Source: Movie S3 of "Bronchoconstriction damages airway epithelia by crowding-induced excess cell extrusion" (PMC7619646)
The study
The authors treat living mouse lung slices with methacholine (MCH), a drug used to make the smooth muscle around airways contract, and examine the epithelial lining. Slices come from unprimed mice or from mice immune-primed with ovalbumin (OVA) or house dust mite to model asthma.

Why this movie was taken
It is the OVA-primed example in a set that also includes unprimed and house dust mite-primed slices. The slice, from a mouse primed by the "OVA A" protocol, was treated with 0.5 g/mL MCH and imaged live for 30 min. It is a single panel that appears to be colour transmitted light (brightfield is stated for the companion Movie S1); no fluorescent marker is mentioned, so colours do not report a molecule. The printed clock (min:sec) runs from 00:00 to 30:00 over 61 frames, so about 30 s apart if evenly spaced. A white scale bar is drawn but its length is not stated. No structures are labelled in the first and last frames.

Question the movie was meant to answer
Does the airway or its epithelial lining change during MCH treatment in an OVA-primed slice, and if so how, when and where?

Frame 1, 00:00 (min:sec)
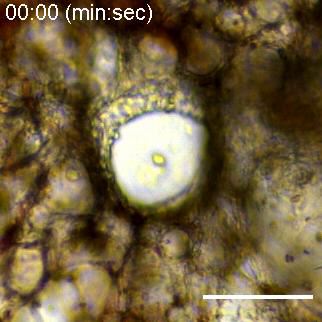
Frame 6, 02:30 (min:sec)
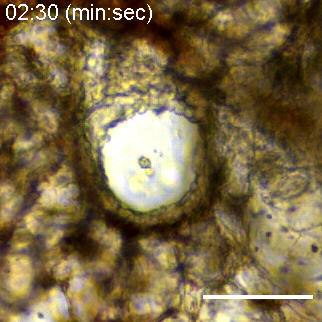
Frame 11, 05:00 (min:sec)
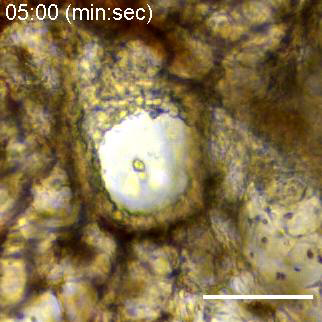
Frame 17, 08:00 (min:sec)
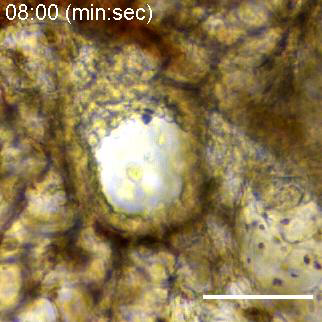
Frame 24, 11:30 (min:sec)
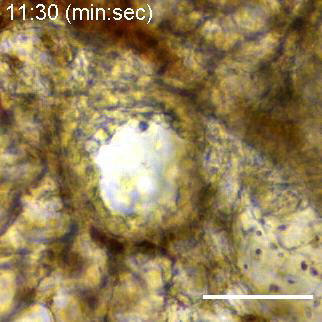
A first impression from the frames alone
Blurred tissue may already lie across the lumen before the visible encroachment. Soft, blurred patches sit inside the apparently clear lumen near the particle from the first frames and become more distinct by about 08:00. Roughly the same region later shows blurred lobes (about 13:30) and then resolvable cell profiles (by 18:00-19:30). Inference: part of the lining, a fold or a loose cell mass may have been present at another depth and then risen or come into focus, so the closure may travel along the airway axis instead of growing inward in one plane. The notes treat the lumen as largely clear at the start.

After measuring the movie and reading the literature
Early blurred patches in an airway stay unexplained
Soft patches inside this open airway are real and sit at another depth in the slice; the one followed (1 of 2 tracked) first blurs along with a nearby particle, and cell-like detail reaches its place only later, so a single focal plane cannot tell whether closure came from the side or from another depth.

What could not be tested comes first. There is no z-stack, so the depth of any object is inferred, and one test of my own reading failed: on the lower-right flank, cell texture does not appear in order from wall to centre.

In a brightfield view of a thick slice, everything along the light path adds to the picture. The first reader asked whether soft patches in the open lumen were lining at another depth, so that closure came from there.

The patches are real. The one lower-left of the particle is about 40 grey levels darker in blue than clear lumen at frame 1, and about half of the lower lumen is dimmed early, against 7-22% of the upper half. Both tracked patches move, so they are not dirt on the optics. The lower-left one stays within about 1 px of the slice while the slice moves about 26 px.

That patch does not become more distinct by 08:00. Its fine contrast drops from a mean of 5.2 (frames 6-12) to 3.7 (13-24), following the particle out of focus (Spearman 0.68). This suggests an object near the particle's depth; that it is debris is my inference. From frame 33, however, the same site gains fine texture. The texture front from the bottom wall is then reaching the edge of the measuring window, so cells arriving and tissue sharpening in place are not separated.

Some inward movement is real. Between frames 26 and 40, 24 of 28 tracked windows in the lower lumen moved inward, median 4.0 px, while the outer wall had no net direction. Along the bottom line texture appears in order from frame 10 to 44. But the front moves about 8 px while profiles move about half that, and focus jumps at frames 5-6 and 50-51. A sloping wall entering focus could supply the rest.

Of two comparable movies, S2 (HDM) shows blurred mottling across the lumen at time 0, and S1 (unprimed) shows it on one side only. So such blur occurs in at least one other airway; two movies cannot link it to priming.

The source paper reports constriction and extrusion, and scores 'empty' lumen from stills. By its legend, Fig. 1 does not include this OVA movie; the figure could not be opened. Fig. S2 shows fixed airways with cells in the lumen. The nearest idea elsewhere is a finite-thickness slice model (PMC7960642). What remains is a caution about focus; a z-stack before and during drug would settle it.

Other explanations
1. SW patch is lining that rises and sharpens in place (first reader's idea): about 15%. For: slice-anchored; site gains texture from frame 33. Against: it blurs with the particle to frame 24; the rise coincides with the bottom front reaching the window.
2. Right-flank veil is oblique wall entering focus: about 55% as a contributor, and compatible with the best explanation. For: unordered onset, focus jumps, blurred walls in S1 and S2. Against: 9 of 9 flank windows moved inward; no z-stack.
3. Pure in-plane advance with no depth effect: about 15%. For: inward tracks, ordered bottom front. Against: unordered flank, focus jumps, particle defocus.
4. Static dirt in the optics: about 2%. Against: 2 of 2 patches move.
5. Bright patch is light refracted by the bulging wall: about 50% for that patch; moves with the flank; untested.
6. Mucus or gel: about 15%; no label, untested.

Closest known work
PMC7619646 (source, opened): nearest; same constriction, crowding and cells in the lumen. It does not analyse depth.
PMC7960642 (opened, passages): model of a slice of finite thickness with axial deformation under contraction; theory, no luminal patches.
PMC4989902 (opened, passages): 2-D strain during methacholine narrowing of mouse slices; no depth analysis in passages read.
PMC10279852 (opened, passages): lumen-area assay; flushes agarose from the airway into the alveoli.
PMC10228656 (review, opened, passages): slices of 150-300 microns and near-complete closure scored by area.
Left as new: only a caution about focus in this movie, not a biological finding.

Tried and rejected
Static optical background: rejected, 2 of 2 patches move. SW sharpening by 08:00: rejected. SW sharpening after frame 30: could not be rejected. Ordered front on the flank: tested and failed. Fine-texture thresholds 5-7 tried on the bottom line. Threshold lumen area not used as a closure measure, because pale cells pass it. S1 and S2 box measures were unregistered and are not used as evidence.

